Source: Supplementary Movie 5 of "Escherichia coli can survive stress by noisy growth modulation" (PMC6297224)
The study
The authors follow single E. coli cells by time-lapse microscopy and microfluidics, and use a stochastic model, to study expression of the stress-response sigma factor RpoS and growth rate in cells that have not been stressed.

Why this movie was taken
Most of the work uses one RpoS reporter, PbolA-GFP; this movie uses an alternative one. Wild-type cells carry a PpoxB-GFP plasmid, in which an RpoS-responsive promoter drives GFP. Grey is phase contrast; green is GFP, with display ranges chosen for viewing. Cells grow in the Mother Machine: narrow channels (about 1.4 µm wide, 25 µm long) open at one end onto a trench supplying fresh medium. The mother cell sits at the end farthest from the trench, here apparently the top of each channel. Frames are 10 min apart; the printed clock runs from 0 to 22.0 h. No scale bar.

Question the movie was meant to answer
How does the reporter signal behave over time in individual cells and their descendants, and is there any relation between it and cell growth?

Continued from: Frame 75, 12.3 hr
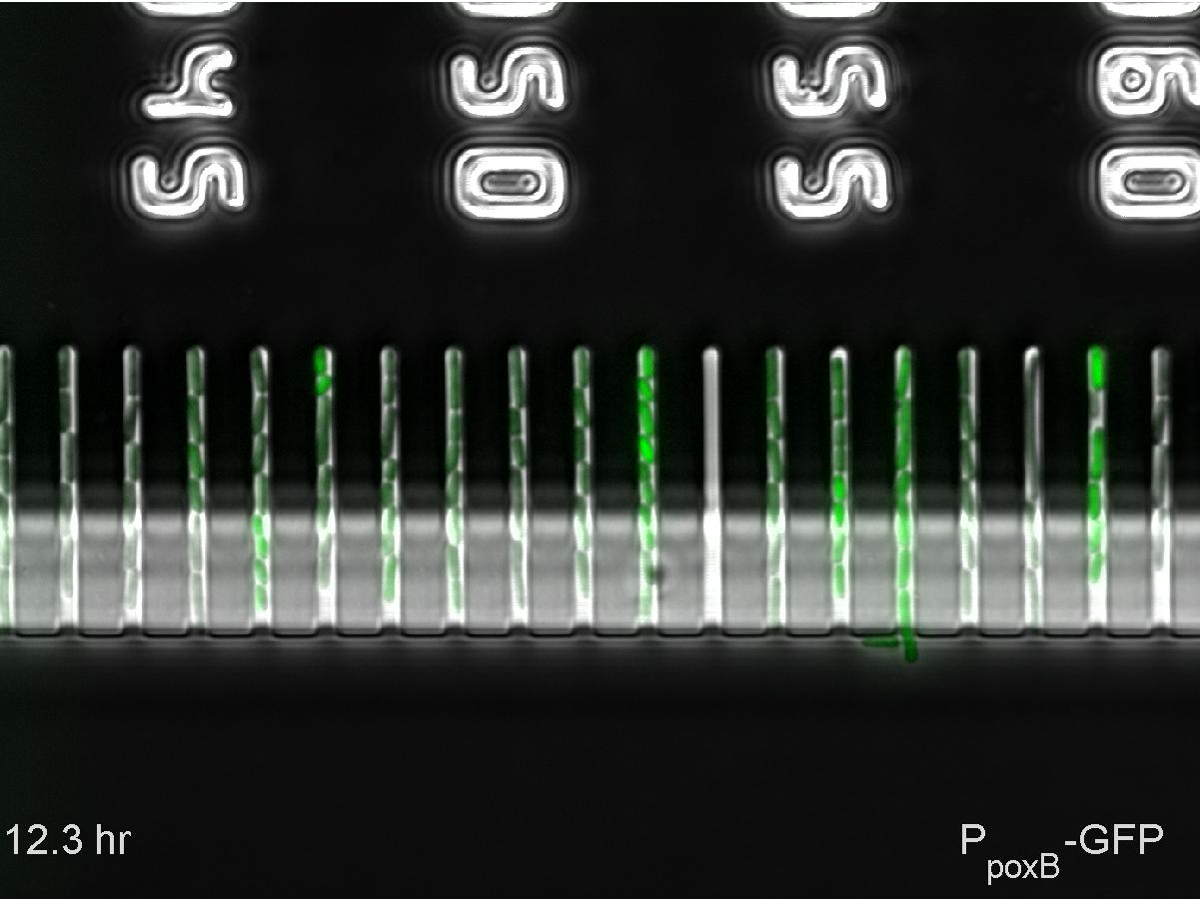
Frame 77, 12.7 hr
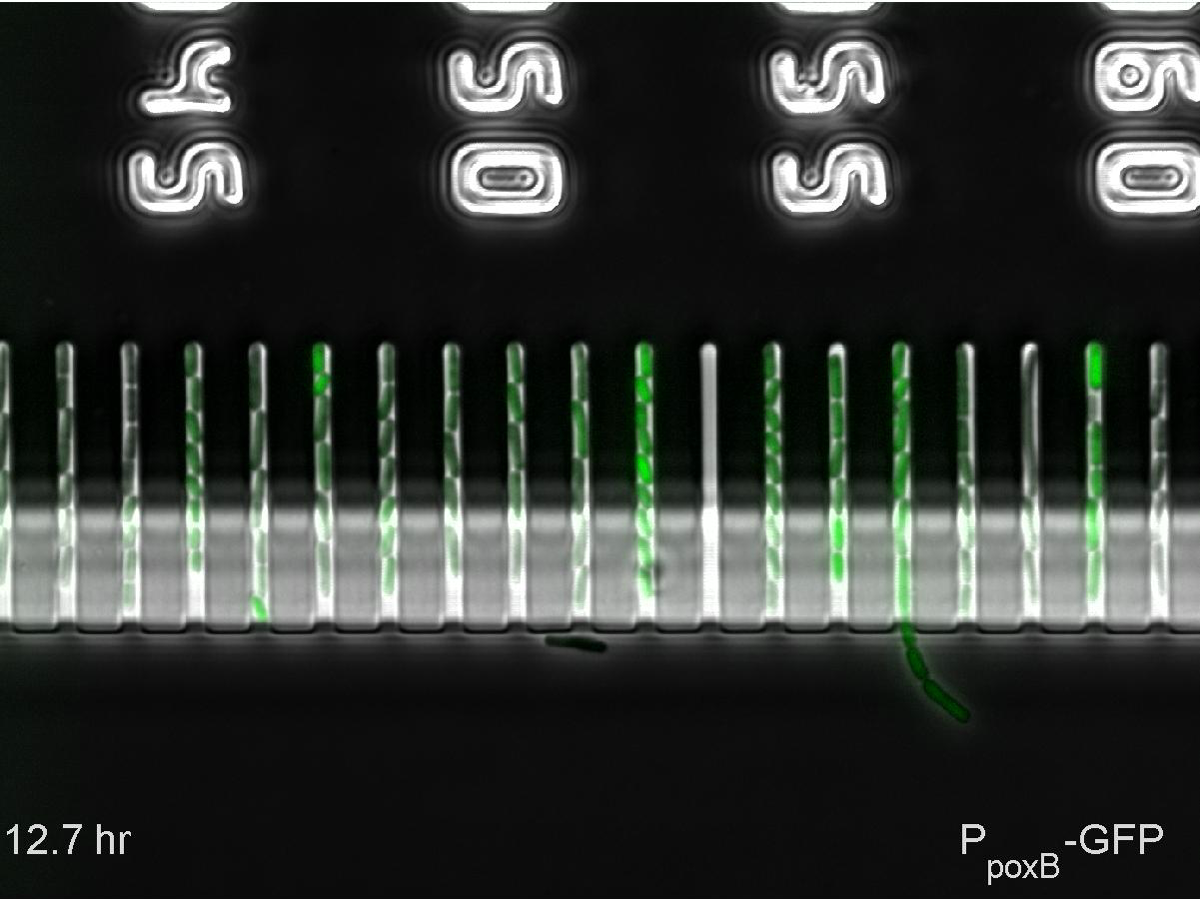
Growth and reporter level line up in graded fashion over these 20 minutes. In the dim family that is sweeping out its last bright relatives, displacement implies a doubling time of about 35 minutes, leaving one bright cell at the exit. Two channels beyond the empty one, moderately labelled cells push a bright pair outward with a doubling time nearer 50 minutes. In the bright family on the other side of the empty channel, a conspicuous bright cell moves only about 1.2-fold farther from the closed end, implying roughly 75 minutes. The compact pair at another closed end barely elongates yet stays bright. These are rough values from four families, but slower dilution would fit this ordering without showing which came first.

In the family that brightened as long cells, the mother has divided into shorter cells, but the family has lost little of its GFP, so division has changed size without ending the pulse. The isolated bright mother and the remnant beside her are nearly unchanged, consistent with very slow growth.

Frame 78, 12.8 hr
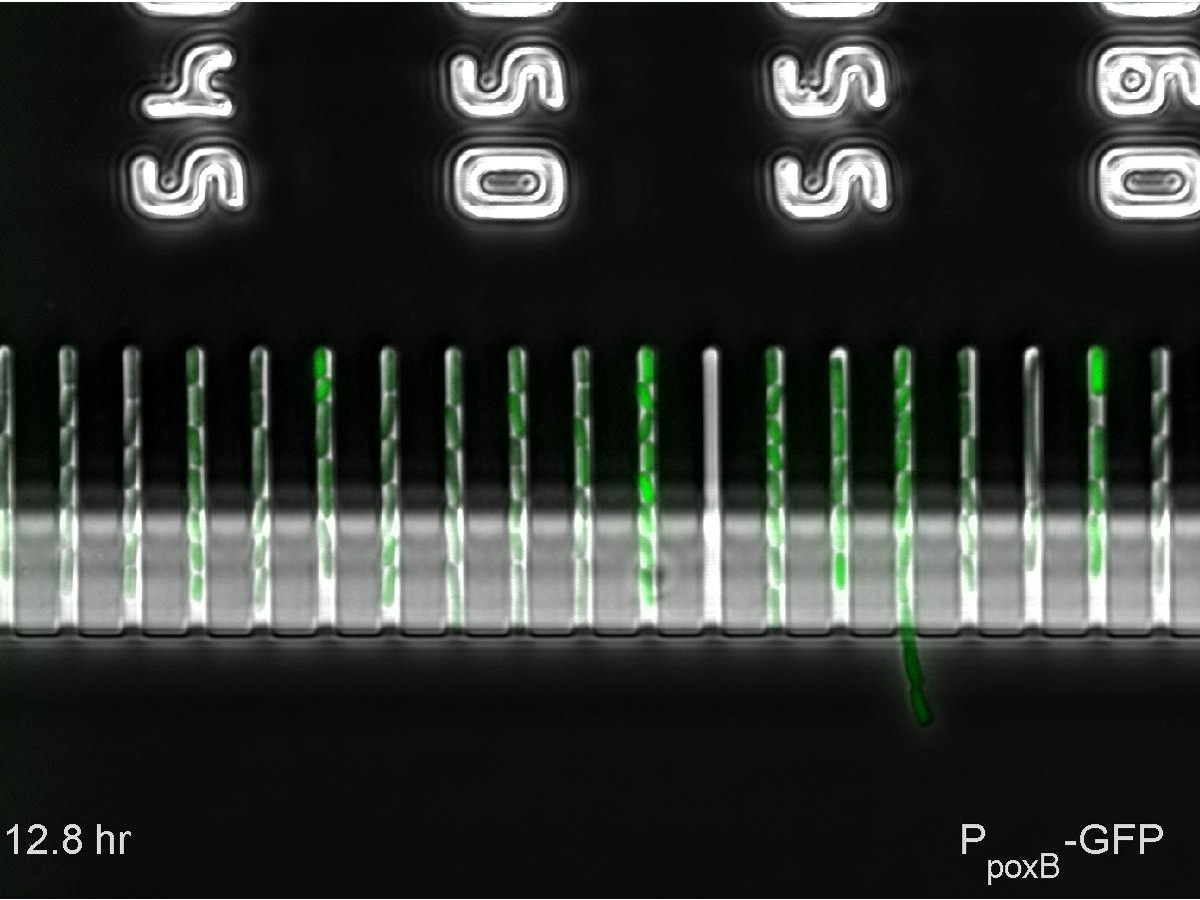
The system holds its course over these 10 minutes, and growth keeps diluting or exporting inherited GFP. Two channels before the empty one, the moderately labelled mother and her brighter neighbour each divide: two cells become four, and the daughters look about as bright as their parents. Division thus shares GFP without changing its concentration; only growth dilutes it. The block they form reaches a little over 1.2-fold farther from the closed end, a doubling time of roughly 35 minutes.

In the brighter family beside the empty channel, the conspicuous cell moves about 1.15-fold farther out, nearer 50 minutes per doubling than the 75 of the previous interval. The moderate family beyond the empty channel expands at about 40–50 minutes per doubling and has probably lost the outer member of its bright pair. The dim family has shed its last bright cell. The ordering of growth by reporter level therefore narrows, and single-frame displacements are imprecise.

The isolated bright mother and the remnant beside her remain essentially unchanged. The compact bright pair lengthens slightly and may be dimming, though one interval cannot show that its RpoS pulse has ended.

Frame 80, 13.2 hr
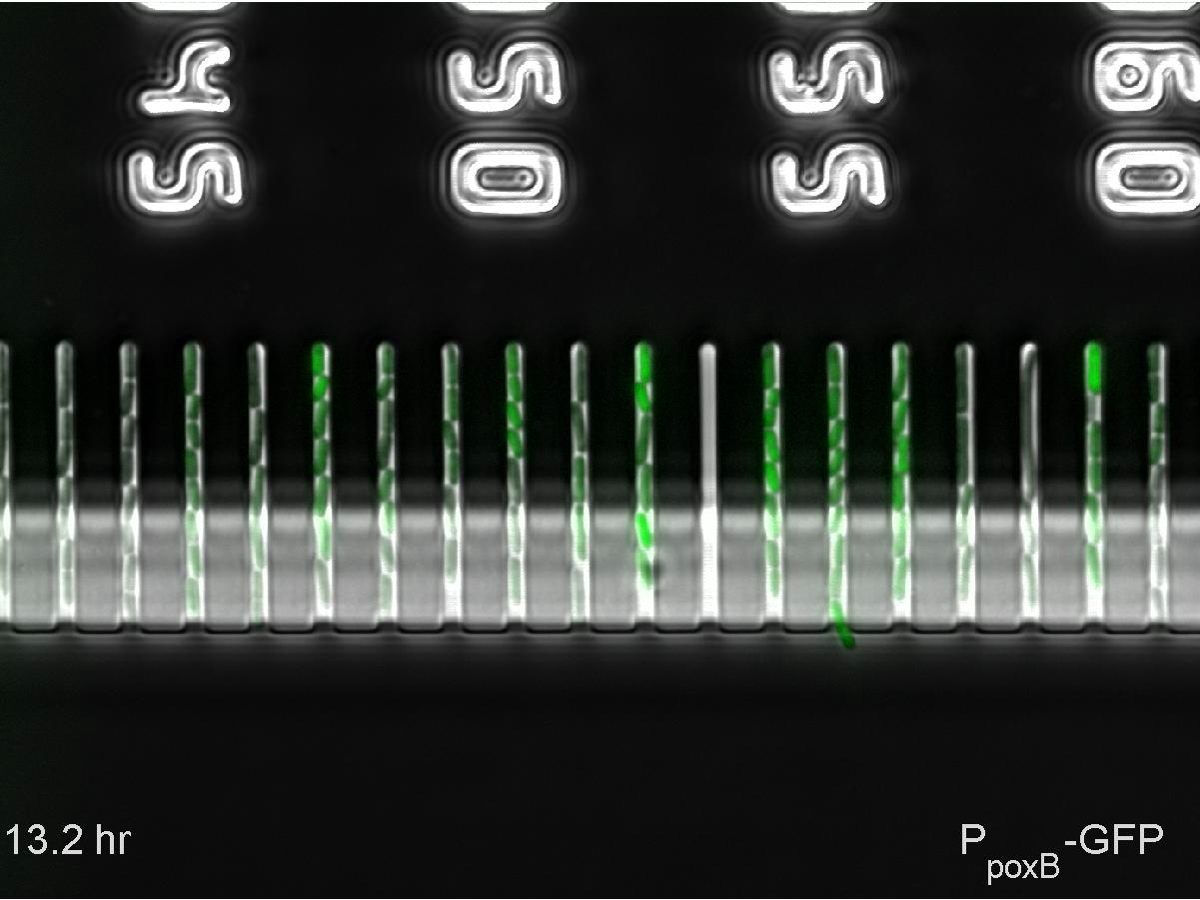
Growth now diverges between close relatives in one channel. In the bright family beside the empty channel, the mother and her bright neighbour lengthen by less than a tenth in 20 minutes, while the two dimmer cells beyond them elongate markedly and push the conspicuous bright cell about 1.3-fold farther out, roughly 50 minutes per doubling. Most of that movement comes from the dimmer cells, although spaces opening between cells may contribute. The family-level ordering from the last notes was therefore too simple: position in the channel blends unequal growth, and the reporter–growth link may be clearer cell by cell.

Two channels beyond the empty one, the long cells divide into short daughters and the remaining bright cell reaches the trench. Its inner neighbour, beside the empty channel, instead brightens while still displacing cells outward, so synthesis there probably exceeds dilution. The compact pair stays bright with little elongation, which weakens the hint that its pulse was ending. The isolated mother also stays bright and barely grows.

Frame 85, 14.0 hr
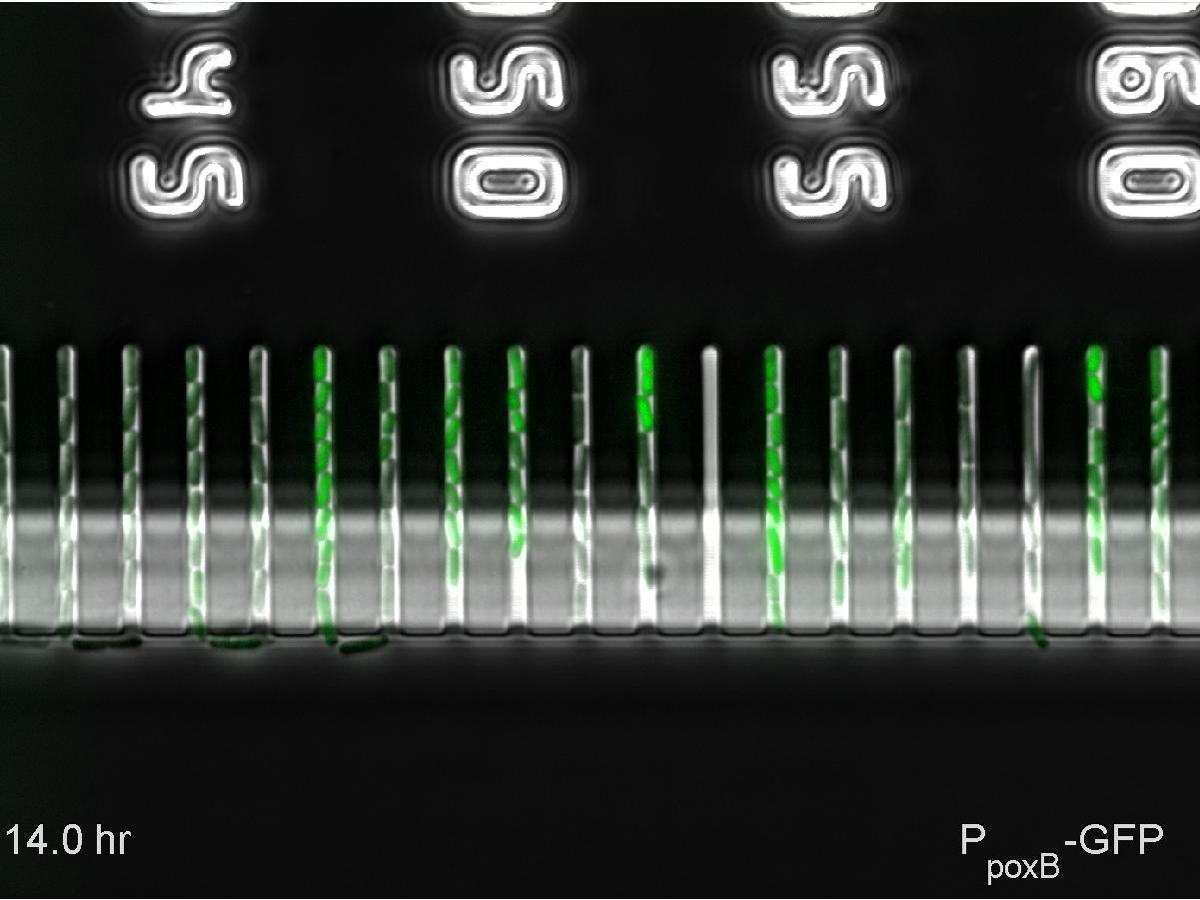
Unequal growth keeps sorting GFP within a single family. Beside the empty channel, the bright mother and her neighbour lengthen only about 1.25-fold in 50 minutes, a doubling time over two hours, and stay bright. The relatives beyond them expel the conspicuous bright cell by 13.7 h at roughly 45 minutes per doubling, and are much dimmer by 14.0 h. Sharing a channel, these cells probably differ in internal state rather than medium.

Across the empty channel, the family fills with short bright cells while a long bright cell beyond them moves outward at only about 80 minutes per doubling, slower than the family's expansion near 12.3 h: RpoS output appears to rise as growth falls, though neither clearly leads. The next two families dim, the nearer one with longer cells, while two others light up independently.

The isolated bright mother appears to divide into two short cells with almost no net elongation. Her very slow growth therefore did not block division. Her daughters remain bright, as little dilution would predict.

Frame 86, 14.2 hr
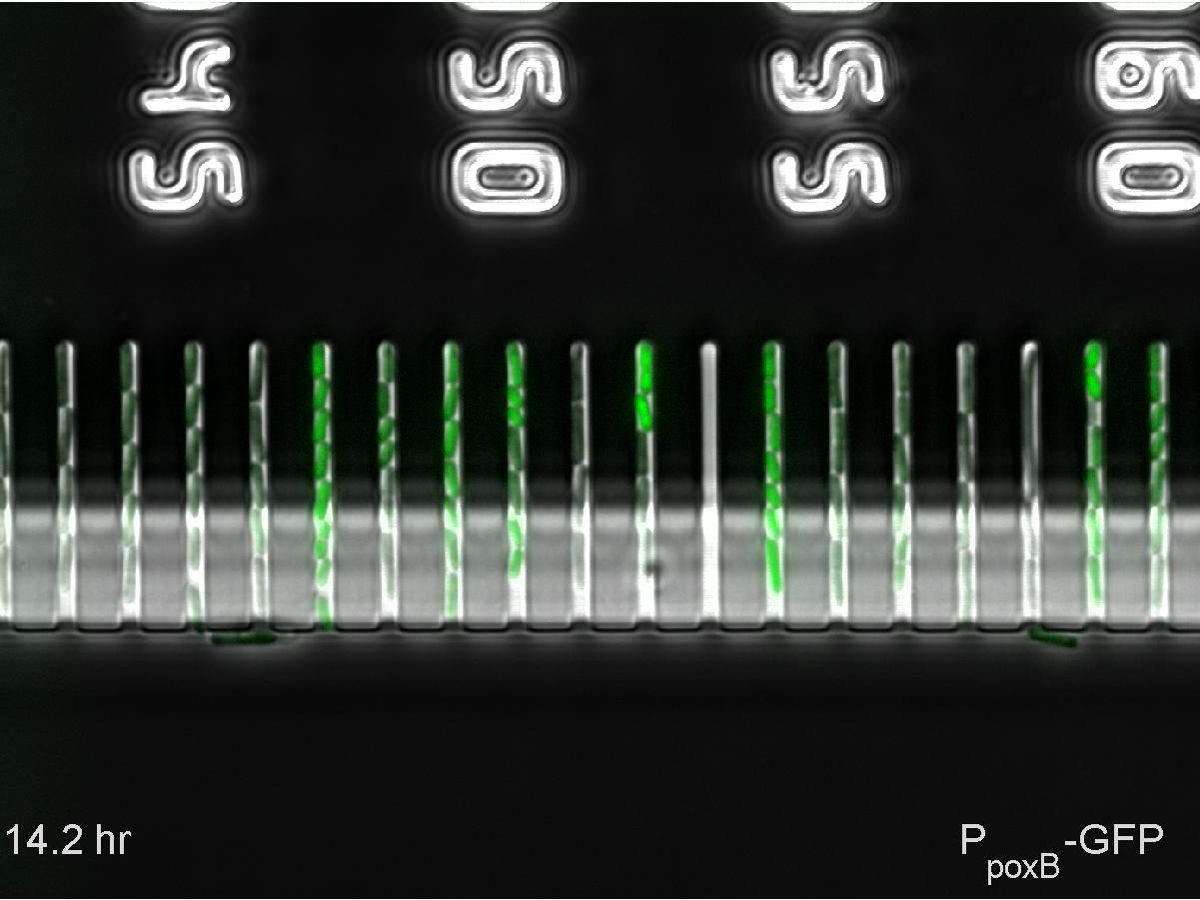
The growth contrast is sharpest within the family of the isolated bright mother. Her two bright daughters add almost no length in these 10 minutes and stay bright, while the moderately labelled relatives beyond the gap lengthen about 1.2-fold, a doubling time near 40 minutes. The gap itself barely changes, so the outer cells are extending mainly by their own growth. With similar access to medium likely within one channel, slow growth in the pair probably reflects their internal state, though injury or ageing of that lineage cannot be excluded.

Elsewhere, the bright family just beyond the empty channel pushes a long bright cell only about 1.1-fold farther out, near 80 minutes per doubling, and sheds its dimmer outermost member. The next two families, both dim, expand nearer 30–35 minutes per doubling. The bright mother and neighbour across the empty channel still barely elongate. This strengthens the association between high PpoxB output and slow growth, but single-interval rates are imprecise and show no order of cause.

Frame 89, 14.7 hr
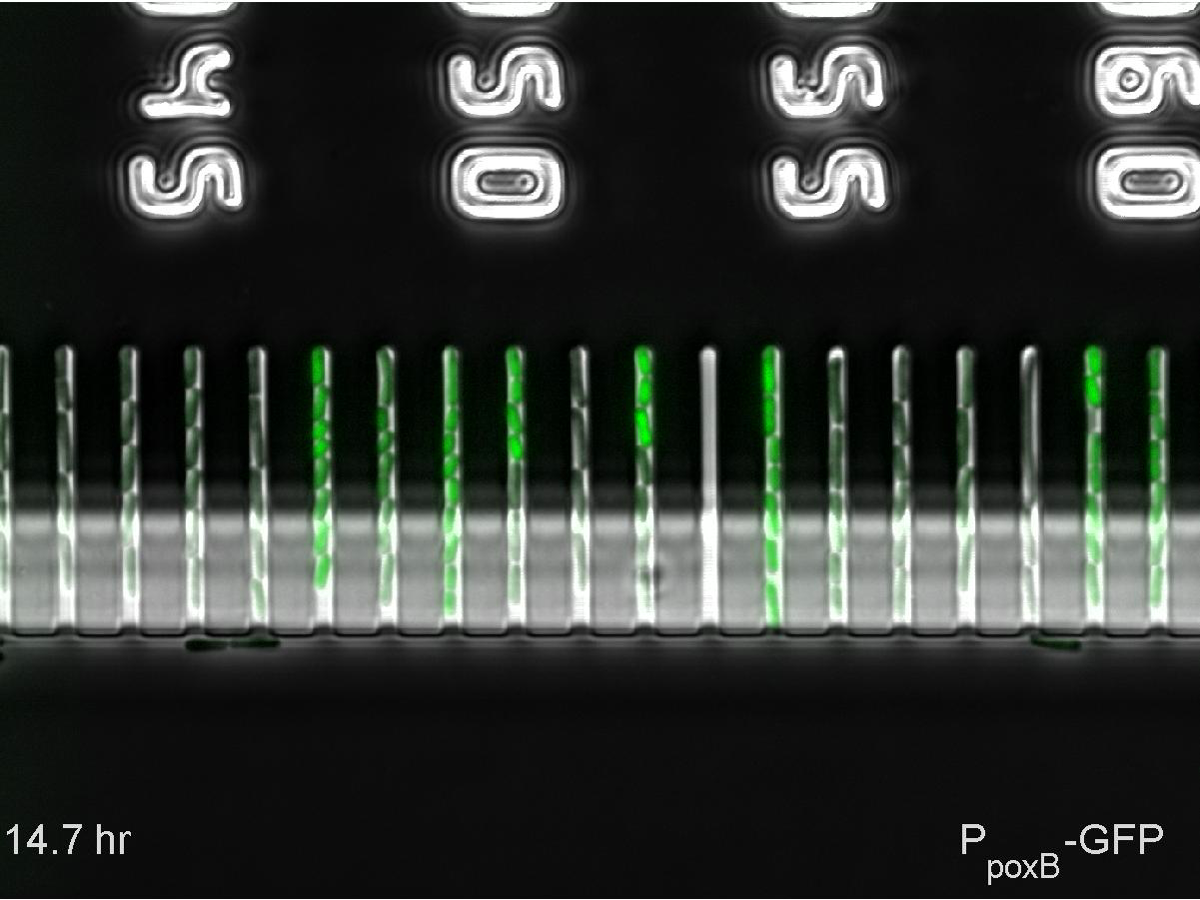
Slow growth and continued PpoxB output hold GFP high at the closed ends, while faster-growing relatives dilute it. Beside the empty channel, the bright mother divides into two short cells, yet she and her bright neighbour together lengthen only about 1.15-fold in 30 minutes, a doubling time over two hours. Their steady brightness despite this growth requires some new GFP, and the cells beyond them remain much dimmer.

Two channels further from the empty one, the mother and her nearest relatives brighten as their block extends about 1.3-fold, roughly 70–80 minutes per doubling. Slower dilution without synthesis could not produce that rise, so RpoS is probably active in them. Their older bright relatives leave or fade, and dimmer cells take their place.

Across the empty channel, the long bright cell exits by 14.5 h while the bright mother and neighbour still need about 90 minutes to double. The isolated bright pair barely elongates. These examples strengthen the reporter–growth association, but still do not show which changes first.

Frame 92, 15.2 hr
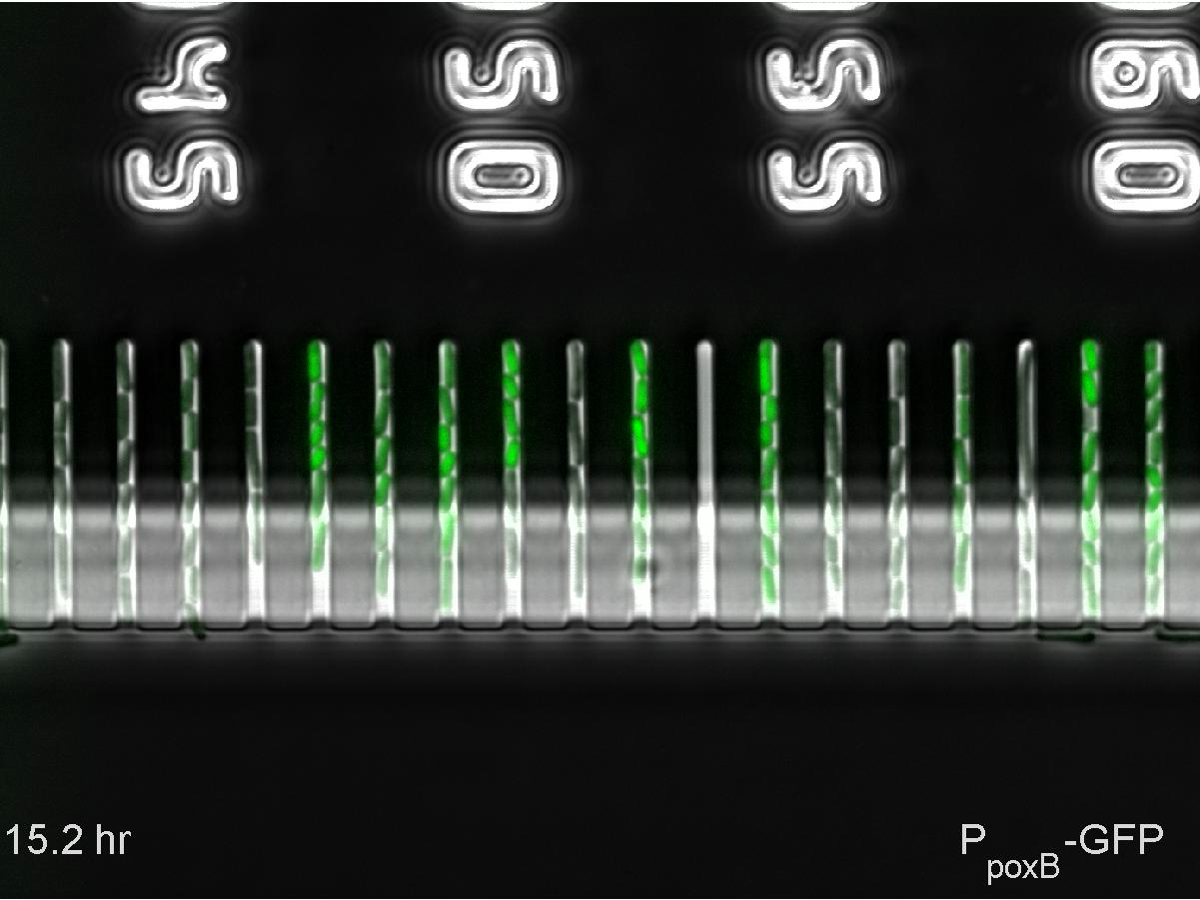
High PpoxB output now goes with slow expansion in the family three channels before the empty one. Its bright block lengthens only about 1.1-fold in 30 minutes, compared with 1.3-fold over the previous 30, while the dim cells beyond it keep reaching the trench. This slowdown is the latest step in a longer decline: the family doubled in roughly 35 minutes near 12 h, and growth has fallen while GFP climbed about sixfold. GFP has now levelled off as growth falls further. With the two changes running side by side, and GFP level lagging promoter activity, this lineage does not show which came first.

Beside the empty channel, the bright cells again elongate only about 1.15-fold and stay bright, so synthesis probably continues. Across it, the mother becomes the brightest member while outward relatives fade, suggesting that sisters' RpoS activity or growth has diverged.

The isolated bright pair still lengthens slowly. At the far edge, its neighbouring family brightens modestly as short cells, and a formerly dim family also gains some GFP, so pulses remain unsynchronised.

